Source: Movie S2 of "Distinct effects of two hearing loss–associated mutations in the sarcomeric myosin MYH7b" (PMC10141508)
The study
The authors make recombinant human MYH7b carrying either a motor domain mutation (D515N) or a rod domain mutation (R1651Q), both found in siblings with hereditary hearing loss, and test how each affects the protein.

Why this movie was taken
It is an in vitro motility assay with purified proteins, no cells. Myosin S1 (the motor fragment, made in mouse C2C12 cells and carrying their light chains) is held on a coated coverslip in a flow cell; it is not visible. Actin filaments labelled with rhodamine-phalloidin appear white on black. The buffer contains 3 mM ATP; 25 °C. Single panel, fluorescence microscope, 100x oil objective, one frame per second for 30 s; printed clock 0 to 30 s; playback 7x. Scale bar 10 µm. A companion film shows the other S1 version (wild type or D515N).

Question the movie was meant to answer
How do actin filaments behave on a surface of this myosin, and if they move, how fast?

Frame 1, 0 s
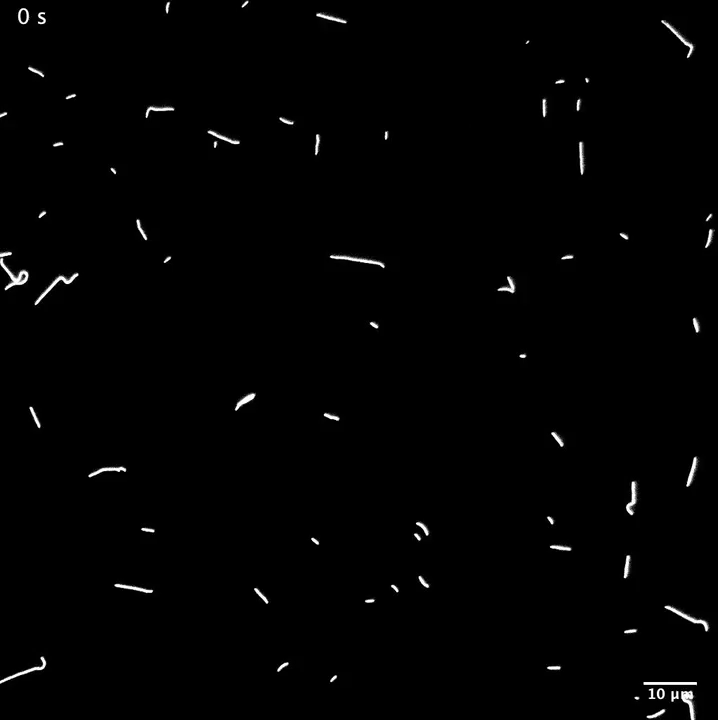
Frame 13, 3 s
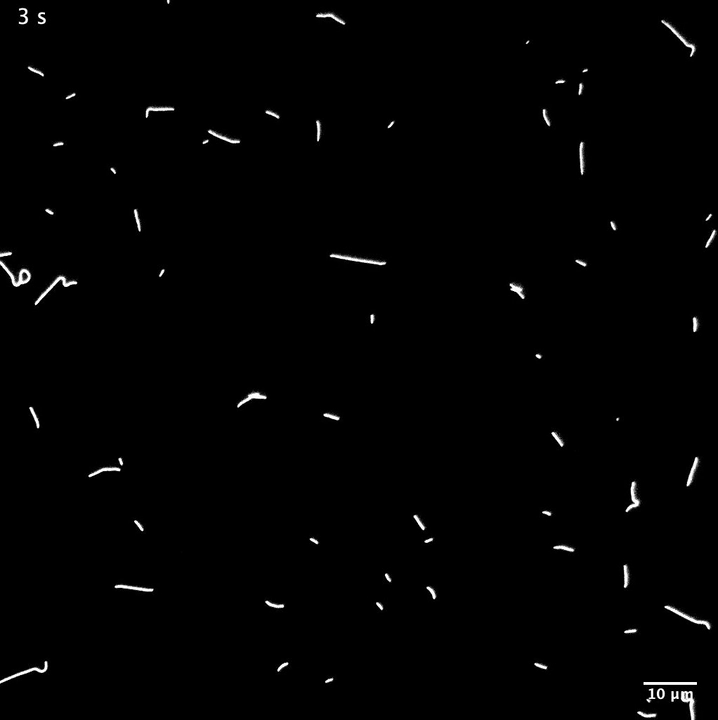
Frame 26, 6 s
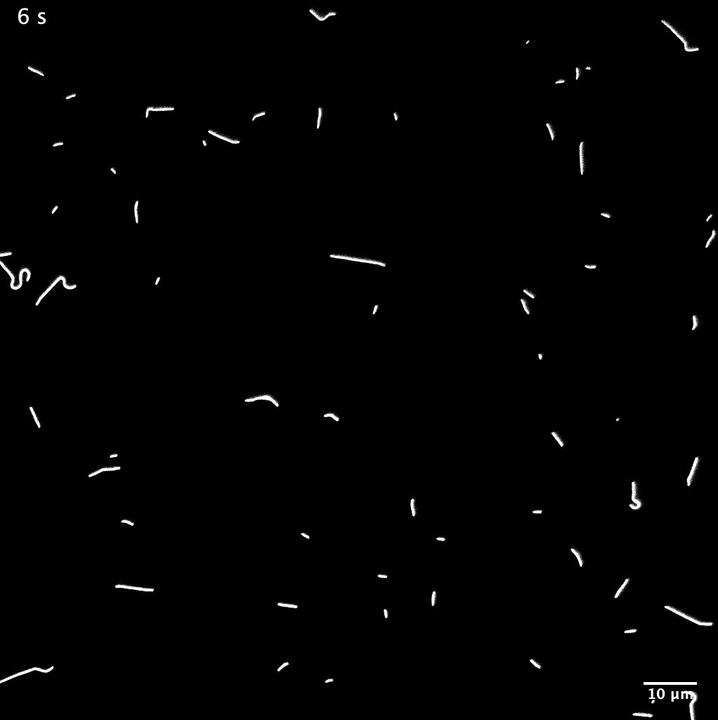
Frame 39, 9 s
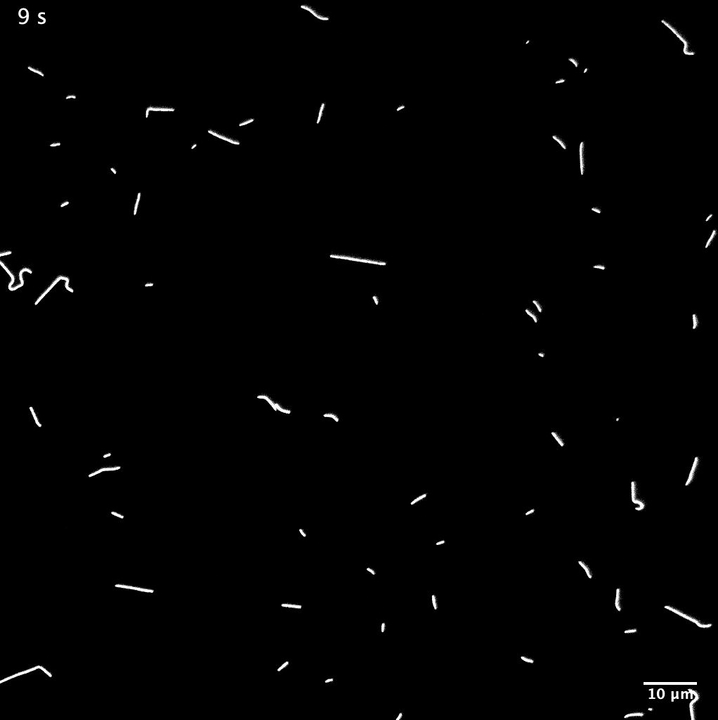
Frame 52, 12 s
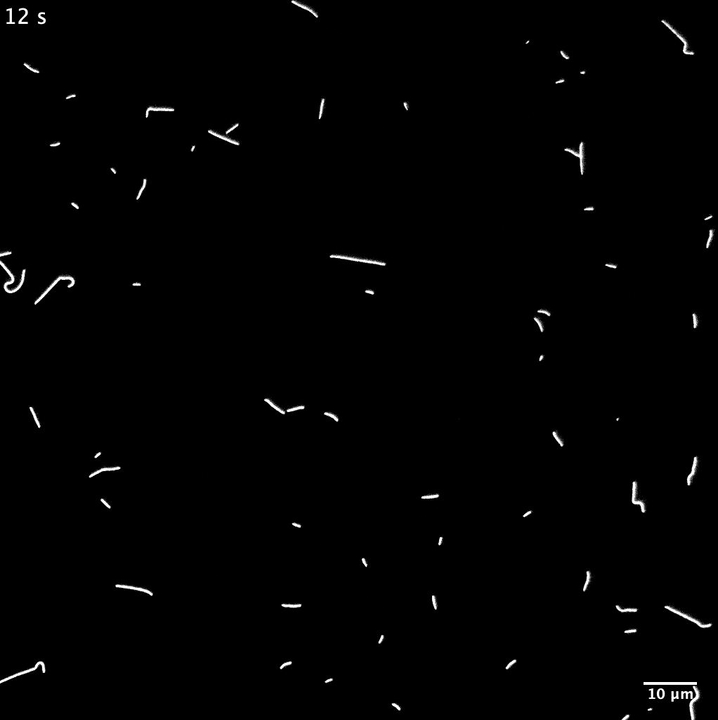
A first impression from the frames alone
Normal gliding speed combined with far more holding: two classes of interaction rather than one uniformly slower motor. The movie shows filaments that either glide at about 0.7 µm/s or stay put for seconds, often within a few micrometres of each other. The notes measure 0.68 ± 0.12 µm/s while moving, against 0.63 ± 0.07 in the companion, but about 37% of tracked time held against 13%. Gliding speed is generally set by how fast attached heads let go, so uniformly slower release should lower the running speed, which is not seen. Inference: a minority of very slowly releasing or inactive heads, or surface contacts, causes the holding. If it repeats across preparations, the mutation may affect head stability or the fraction of active heads more than the cycle rate. One field per condition and an uncertain film label prevent attribution to D515N.

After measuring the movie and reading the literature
Mutant-labelled film: fast gliding, more stuck filaments
In the one film labelled as the mutant myosin, 20 of 55 actin filaments, mostly longer ones, stay stuck at the start against 3 of 61 in the one wild-type film, while the uninterrupted runners glide somewhat faster, but with one film of each the cause, including the mutation, cannot be told.

First, what cannot be tested: there is one film per myosin version, no blocking-actin control and no measure of inactive heads. Cause and any link to D515N are therefore open.

In a gliding assay, surface-bound myosin heads push actin. Running speed reflects stroke size and release rate; the share of filaments that fail to run can instead reflect a few points that never let go. The first reader saw more holding in this film at unchanged speed.

The holding is real. Counting each filament once, 20 of 55 stay in place for the first 6 s against 3 of 61 in the companion, and later windows agree. Seventeen distinct filaments are held throughout against six. Without tracking, 49% of lit pixels remain lit after 20 s against 12%. Steps fall into a held peak and a gliding peak. Both films share timing and scale.

Unchanged speed is not supported. Uninterrupted runners cover 0.755 µm/s (n=13) against 0.580 (n=14) over three seconds, near the published 0.716 for D515N and 0.597 for wild type, which favours the file label. But the difference shrinks and loses significance when filaments with much paused time are included (p=0.085 to 0.98).

Held filaments are mostly long: 9 of 13 above 5 µm but 2 of 15 below 2 µm; in the companion only 1 of 20 above 5 µm. That fits sparse anchors, which long filaments meet more often. Movers do not pause more beside held filaments, and one glides past one. Two results limit this. Moving filaments begin long holds only twice as often per µm as in the companion, 0.038 against 0.019, and three times less often than the held filaments imply. Their overall pause fraction is not clearly different. So the permanently held long filaments may be multiply anchored, bundled, or stuck on landing. My earlier reading that one had broken was wrong; a separate filament glides off it.

The paper reports only mean velocity for this assay (Fig. 2D, Table S3), plus unchanged ATPase and detachment (Figs 2A, 3D,E), which give no hint of a slow class of heads. Gels look alike. Dead heads were spun out, but blocking actin is not described. About 17 filaments per movie were analysed.

Trace slow-release myosin is already known to cause pauses without slower running, and motile fraction varies between experiments. What is left as new is an unreported count from one pair of films, best read as ordinary assay variation until replicated.

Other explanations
1) Flow-cell or preparation difference (dead-head removal, blocking, oxidation), about 65% as the reason the two films differ; a source for the anchors, not their opposite. For: one field each; PMC6494787 finds motile fraction varies more between experiments than between preparations. Against: nothing here. Untested.
2) Higher S1 density in main with the same dead fraction, 15%. For: steadier motion (backward steps 1.4% against 4.5%; forward step SD p=0.01). Against: same 0.4 µM loading stated; lateral wobble p=0.17.
3) D515N makes unstable or non-releasing heads, 10%. For: the film's label. Against: ATPase (kcat 0.78 against 0.80), detachment in the trap (Fig. 3D,E: 8.8 against 9.9 per s, p=0.39) show no slow class; trap myosin was also spun free of dead heads, so this is not decisive.
4) Actin bundles or actin stuck to bare surface, 15-20%. For: long, permanently held filaments exceed what movers meet. Saturated display prevents a brightness test.
5) Uniformly slower release, <5%. Against: bimodal steps, no slower running.
6) Swapped labels, about 10%. Uninterrupted-runner speeds 0.755 and 0.580 match published 0.716 and 0.597; other averages (0.594, 0.529) keep only the order.
7) Drift, repeated frames, tracking fault, <3%: held and moving neighbours coexist; tracking-free overlap agrees.

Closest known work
Nearest: PMC5524339 (opened in part): trace slow-release G680V myosin gives pauses alternating with steady running, more non-motile filaments and running up to twofold faster. Same: holding separable from running speed. Differs: deliberate mixture, skeletal HMM.
PMC6494787 (opened in part): dead heads are obstacles; spin-down or blocking actin raises motile fraction, blocking without slowing. Same: motile fraction separable from speed. Differs: no mutant.
PMC9800208 (opened in part): source of the WT data and tracker; no held fraction in the passages read.
PMC6445948: search opening only.
Left as new: only the unreported held counts, 20/55 against 3/61, for one film of each MYH7b version.

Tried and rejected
Breakage of a held filament, claimed in my first draft: withdrawn. At full time resolution a separate short filament already overlaps the held one in the first image and glides off. Uniform slowing: rejected. Broad sticky patches: not needed in main; in the companion pausing near its few held filaments is higher (42% against 20%, 71 steps), so local patches there are possible. Ageing: held share flat at 52, 50, 48%. Edge-only effect: 61% within 100 px of the edge, 42% elsewhere, so edge position contributes. Single-anchor density as a full explanation: fails by about threefold in main. Searches for a published mobile fraction for D515N found none.

